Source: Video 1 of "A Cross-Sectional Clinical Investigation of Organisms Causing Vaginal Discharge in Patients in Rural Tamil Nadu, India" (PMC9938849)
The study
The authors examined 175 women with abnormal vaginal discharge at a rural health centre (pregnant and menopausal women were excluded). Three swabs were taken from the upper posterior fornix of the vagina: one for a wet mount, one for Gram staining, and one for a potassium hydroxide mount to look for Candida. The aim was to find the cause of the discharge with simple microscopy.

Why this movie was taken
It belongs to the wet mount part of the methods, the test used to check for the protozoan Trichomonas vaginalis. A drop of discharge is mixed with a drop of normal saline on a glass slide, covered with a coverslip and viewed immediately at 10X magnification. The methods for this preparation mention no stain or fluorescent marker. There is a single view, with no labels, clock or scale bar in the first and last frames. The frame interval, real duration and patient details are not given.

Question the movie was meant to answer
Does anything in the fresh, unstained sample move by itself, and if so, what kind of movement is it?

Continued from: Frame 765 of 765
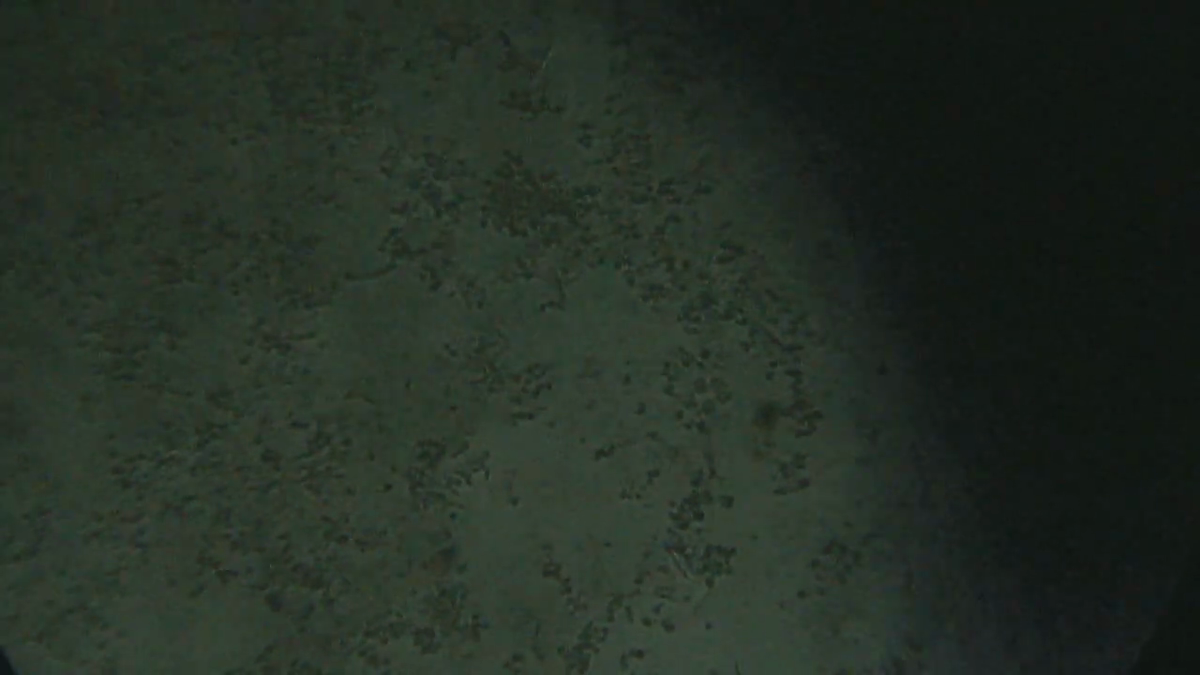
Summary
Vaginal discharge mixes shed squamous cells, mucus and bacteria, with neutrophils added when the epithelium is inflamed. A live trichomonad moves through it on its flagella, while host cells should mostly move only when carried. From frame 1 to about frame 429, nearly all the small cells, single and clumped, kept their spacing, and small shifts were shared with the field rim, as camera movement would cause. Against that still background, one cell near the shaded edge glided about 18 body widths along a curving path, passing a fixed cell and turning away from the shade. From about frame 429 to 490 the whole suspension travelled together, so the slide was probably moved. A crowded area rested from about frame 491 to 545, travelled again, and rested from about frame 597 to 765. In both rests a few cells pivoted, turned or left their neighbours while most stayed fixed. The still cells are most probably leukocytes held in mucus or settled on the glass; the moving minority are most probably trichomonads, but nothing in the preparation labels either.

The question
Yes, some cells move by themselves. Once the shared movement is allowed for, three kinds remain. One is a slow, steady glide of about one body width every 20 to 25 frames, with gentle turns (frames 1 to about 429). The second is rocking in place: a cell at the rim of a large clump tips down and swings back up repeatedly (about frames 491 to 545 and 597 to 765). The third is departure, when a cell works free of a short strand and turns as it leaves (about frames 655 to 765). Isolated neighbours stay within about a quarter of a body width, and the moving cells go in different, even opposite, directions, so camera movement and simple flow do not explain them. The movement is slower and smoother than the quick, jerky darting often described for this parasite. The frame rate is unknown and flagella are not resolved, so trichomonads are likely but not proven.

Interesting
1. Motile cells are few: about a dozen places stand out among several hundred bodies. Most trichomonads present may have stopped swimming, or most bodies may be leukocytes; the second is likelier, with moderate confidence. Warming a fresh mount to 37 °C at 40X, acridine orange staining, and culture or a nucleic acid test would separate them.

2. Some moving cells stay attached while rocking, and one leaves. This could be trichomonads held by host cells or mucus; adherent isolates switch between a swimming and a crawling form (PMC10434240). Confidence is moderate. Crawling neutrophils reach only about 20 micrometres per minute (PMC6177179), so a known frame rate and a scale bar would test that alternative.

3. Thin strands and straight rods lie among clumps (frames 1–425 near the shade, and 597–765). They could be Candida pseudohyphae, with some grape-like clumps being yeast, or mucus and fibres. Confidence is low. The potassium hydroxide mount, calcofluor white staining and culture would distinguish them; mixed infections occur.

